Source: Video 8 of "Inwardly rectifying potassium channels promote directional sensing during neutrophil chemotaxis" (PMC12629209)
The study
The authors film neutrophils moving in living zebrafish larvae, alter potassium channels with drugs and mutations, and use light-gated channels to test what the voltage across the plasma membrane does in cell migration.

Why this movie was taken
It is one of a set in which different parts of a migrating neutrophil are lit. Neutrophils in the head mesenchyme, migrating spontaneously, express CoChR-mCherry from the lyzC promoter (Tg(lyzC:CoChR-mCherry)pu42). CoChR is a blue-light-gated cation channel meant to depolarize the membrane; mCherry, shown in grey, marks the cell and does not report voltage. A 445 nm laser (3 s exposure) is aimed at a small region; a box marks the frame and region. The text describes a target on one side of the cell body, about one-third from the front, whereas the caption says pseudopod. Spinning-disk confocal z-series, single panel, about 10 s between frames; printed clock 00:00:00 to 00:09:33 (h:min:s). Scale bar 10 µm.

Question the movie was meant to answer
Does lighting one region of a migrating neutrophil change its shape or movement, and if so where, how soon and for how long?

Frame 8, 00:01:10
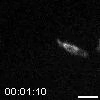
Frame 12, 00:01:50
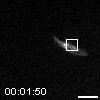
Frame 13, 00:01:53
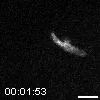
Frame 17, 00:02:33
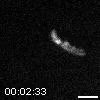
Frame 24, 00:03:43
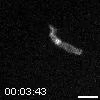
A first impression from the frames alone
A ragged protrusion stands on the lit flank within seconds of the 3 s pulse, but never becomes a front. Seen: the flank is smooth before light. At 00:01:53 a ragged bulge of about 1.5-2 µm stands at the front edge of the target; it is still clear at 00:02:03-00:02:13, a rounded bump at 00:02:33 and gone by 00:02:53. Known: CoChR current should end soon after light-off, while actin fronts compete with each other. Inference: a brief local depolarization or calcium entry may start a protrusion on a cell side that was not protruding, and the established front then outcompetes it. The bulge would then measure how long a voltage-triggered protrusion lasts without further input. The box outline and a display change between frames 12 and 13 limit certainty about its onset.

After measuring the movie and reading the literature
Lit cell side sprouts a short-lived bump
In 1 of 1 filmed cells, after a 3-second blue flash on one side of a crawling zebrafish neutrophil carrying a light-gated channel, a bump up to 2 micrometres high stood there in the next frame and was gone 40-50 seconds later, which the authors already report for 7 of 10 cells.

What is missing comes first. No channel-free neutrophil lit with the same small flank spot was found, no unlit-flank rate is given in the passages read, and no actin or calcium signal was recorded. The files hold one flank-lit cell, so every claim about this movie is 1 of 1.

A neutrophil crawling in a zebrafish head carries CoChR, a light-gated cation channel. After a 3 s flash on its upper flank, a bump stands at the corner of the target. Against a smooth outline it measures 1.5, 2.0 and 1.7 µm in the first three frames, about 1.1 µm at 02:23-02:33, and is gone by 02:43, while the opposite flank stays near 0.5 µm. Its area of 6-7 µm2 exceeds any earlier frame. The brightness step at the flash cannot raise one flank alone.

Several measurements speak against a clean story. Unlit deviations of 0.9-1.7 µm occur in this cell, one near the same place. The flank may rise by up to 0.5-1 µm in the boxed frame. In the printed 3 s the front tip moves 2.3-2.8 µm, far above the usual step, though one other step is as large. Methods say the series was paused to draw the target, so 'within seconds' is not secure.

Other movies show one cell each. A lit branch takes over in Video 7. Video 9 grows a side lobe where it was not lit. The mCherry control, lit all over, shows a short side fork in the first frame after light, gone 20 s later. That fork lowers my confidence that the channel is the cause.

The paper already reports the finding: small transient protrusions lasting 30 s in 7 of 10 cells, with this very cell in Fig. 4C. It adds that 9 of 10 control cells protruded and 0 of 12 with pertussis toxin. This favours a Gi/o-dependent response, but the shown control was lit at one end, not on its flank.

That light through CoChR caused the bump is my best explanation, at about 60%. Whether voltage changed only locally is unsettled: in Video 6 the ratio fell in lit and unlit parts, more in the lit part, and the authors could not see local depolarization. Competition with the old front is inference, in keeping with HL-60 studies. Verdict: confirmed, and already the stated result of this movie.

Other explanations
1. Spontaneous side bump coinciding with the pulse, about 20%. For: unlit deviations in this cell, V9 unlit lobe, side projections late in this movie beside a second cell. Against: size, place and timing here; 7/10 in the paper, which gives no unlit rate for comparison in the text I read.
2. Blue light, heat or damage acting without the channel, about 12%. For: V10 mCherry side fork right after light (1 of 1), strong laser. Against: that fork is at the front of a wholly lit cell and can be an ordinary split; 0 of 12 with pertussis toxin, all of which were lit.
3. Osmotic swelling from ion entry, about 5%. Raised by a reviewer; the authors' answer is indirect. Needs volume data.
4. Display change, box ringing or focus, about 3%. Against: five box-free frames with smooth decay on one flank only.
Timing issue, separate from cause: Methods say the series was paused to draw the region, so the printed 3 s may understate the gap; the tip jump fits, but a real surge would look alike and one other step is as large.

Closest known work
Nearest: PMC12629209 (source, opened): same cell, same observation, same reading. What is left as new is only the measured size course and the clock caveat.
PMC8595366 (opened in passages): HL-60 cells with a light-gated Gi receptor at the rear; after brief stimulation 6% reversed and 7% flipped briefly and went back. Same: a short local input is overridden by existing polarity. Differs: receptor, rear, in vitro.
PMC10553818 (opened in passages): opto-PI3K at a lateral edge tends to make HL-60 cells turn and persist; two sites compete. Differs: sustained input and turning.
PMC3914813 (abstract only): transient lamellipodia. My 10 searches returned no other channelrhodopsin-evoked side protrusion in a neutrophil.

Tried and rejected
Display-rescaling artefact: rejected. First outline-overlap script split the cell in frames 13-18; its values are discarded for all movies and replaced for this one by a check. Fixed-window brightness is contaminated by the box in frame 12. Solidity in V10 did not detect the fork visible by eye, so it is no evidence of absence. V6 scale-bar detection failed, so its areas are relative only: the out-of-box area did not grow in the first post-light frame (919, 926, then 885) and rose to 1503 in the next, while the in-box area rose by about 13%. V9 lobe window was misplaced or confounded by cell motion and falls after light; the lobe rests on viewing. V6 masks are crude and the front is partly saturated (5-8% of pixels).

